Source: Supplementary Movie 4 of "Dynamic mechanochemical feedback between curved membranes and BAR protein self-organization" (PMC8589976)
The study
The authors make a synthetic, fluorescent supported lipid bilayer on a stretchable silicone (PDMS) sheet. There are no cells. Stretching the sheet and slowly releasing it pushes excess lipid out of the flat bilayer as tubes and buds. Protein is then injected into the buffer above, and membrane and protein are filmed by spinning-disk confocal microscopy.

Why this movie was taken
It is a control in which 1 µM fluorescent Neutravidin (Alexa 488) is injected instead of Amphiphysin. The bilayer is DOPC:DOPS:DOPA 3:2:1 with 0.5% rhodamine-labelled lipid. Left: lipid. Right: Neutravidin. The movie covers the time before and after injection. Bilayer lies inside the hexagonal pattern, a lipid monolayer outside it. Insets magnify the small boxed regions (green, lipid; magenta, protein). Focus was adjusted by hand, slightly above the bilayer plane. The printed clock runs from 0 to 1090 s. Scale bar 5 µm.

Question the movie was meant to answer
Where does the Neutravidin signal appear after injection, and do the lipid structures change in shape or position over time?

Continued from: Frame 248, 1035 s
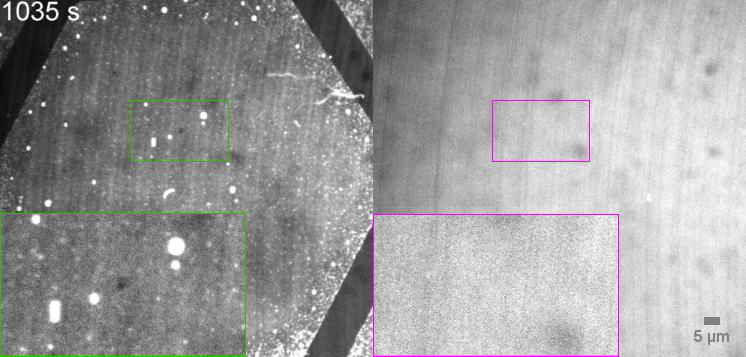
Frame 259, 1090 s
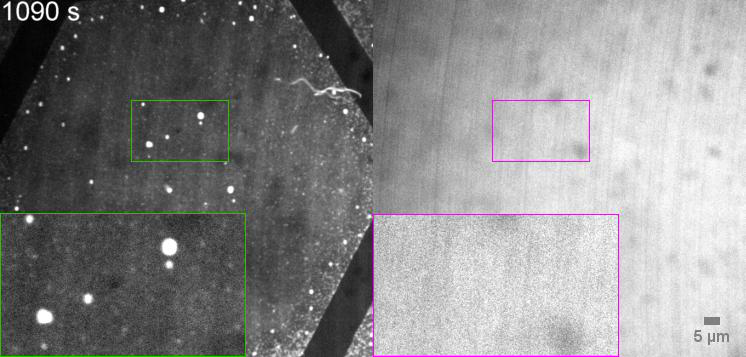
The surplus lipid ends the movie still anchored and fluctuating under dissolved Neutravidin, with no sign of coating. The inset's longest tube tilts from a compact form at 1045 s to a slanted short rod at 1060–1070 s, then rounds up by 1090 s. The left tube below it bends and pivots until 1080 s; its neighbour elongates at 1055–1070 s, and both are compact at the end. Tilt explains the last quick changes, but not the trend. The longest tube, 5–6 µm in the first two minutes, now measures 2–3 µm and is thicker; the right tube below has gone from about 6 to 3 µm, while the left one still reaches 4.5 µm. The largest rounded structure has widened from about 1.4 to 2.2 µm since 25–45 s, probably by filling with water or collecting lipid, whereas smaller buds have not. The border strands bunch and arch, then one unfolds inward again while still attached.

The protein spot of 1035 s lies over 10 µm away as a curved streak at 1045 s and has moved about as far again by 1050 s. It matches no lipid structure, supporting a drifting aggregate. Neutravidin haze brightens slightly as flat lipid dims, probably because focus rises.

Across the movie, protein outlines no tube or bud, and much of the rounding preceded its detection. Passive mechanics therefore probably explains the shape changes, although weak binding could hide under the haze.

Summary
Releasing a stretched silicone sheet expels surplus lipid from its supported bilayer as tubes and buds. At 0 s these are rods a few micrometres long, round spots and curled border strands. They have no cellular energy source, yet they pivot and bend at nearly fixed sites, probably through thermal motion.

Beneath these swings, many relax. In the inset the upper tube of a pair appears round from 25 s, the lower from 39 s and a third from about 170 s, all before protein is detected. The longest shortens throughout, from about 6 µm (90–130 s) to 4.7 µm by 255 s, 3–3.5 µm by 400 s and 2–3 µm at the end, growing thicker. The right tube below the inset goes from about 6 to 3 µm, while its left neighbour keeps most of its length. The largest bud widens from about 1.4 to 2.2 µm. Passive retraction, which lowers bending energy, is the likeliest cause; a protein-free recording from the same study shows the same tube-to-bud relaxation.

The Neutravidin channel, marked as injected from 18 s, flashes at 22–24 s, from stray light or a passing plume. Protein then rises from about 275–285 s, fastest and nearly steadily between 320 and 395 s, and reaches a plateau near 550 s, apart from a dip at 700–800 s. Border strands meanwhile unfold (885–925 s) and recoil.

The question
Neutravidin appears as a diffuse haze across bilayer, lipid-poor border and monolayer, outlining no tube or bud (525, 865 and 1090 s). The haze dims when flat lipid brightens, and averaged over 715–865 s several tubes and buds are about 2% darker than their surroundings, as expected if they displace dissolved protein. In other work, Neutravidin is negatively charged at pH 7.5 and does not stably adsorb to bilayers lacking biotin (PMC9316181). Exceptions are small fixed deposits, the brightest on the inset's lipid-poor spot (from 525 s) and fainter ones on two similar specks, and drifting aggregates (645–710 and 1035–1050 s).

Lipid structures keep their sites but do change shape: several shorten or round up (compare 0, 90, 255 and 1090 s). Since much of this precedes detectable protein, it gives no sign of protein-driven remodelling. Weak binding could still hide under the haze, and an effect on the pace of later retraction is not excluded. Amphiphysin is not tested here.

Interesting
First, tubes round up unevenly without detectable protein: two tubes side by side below the inset end with very different lengths. Differences in length, anchoring or connection to the bilayer could set the pace. I am fairly sure several retract, less sure why. Three-dimensional imaging would separate retraction from tilt, photobleaching recovery would test the connection, and varying osmolarity would test whether water uptake swells the largest bud.

Second, lipid-poor specks persist beside surplus lipid that could in principle fill them, and they are the only fixed sites on the membrane identified as collecting protein. They may be pinned defects exposing silicone or embedded debris. The match is good to about half a micrometre; its cause is uncertain. Atomic force microscopy, or blocking the silicone before injection, could distinguish these.

Third, border strands repeatedly extend and recoil while attached. They may be floppy, low-tension tubes storing lipid and moved by thermal motion or weak flow. Attachment is fairly sure, mechanism less so. Controlled flow, faster imaging and tether-force measurements would test it.

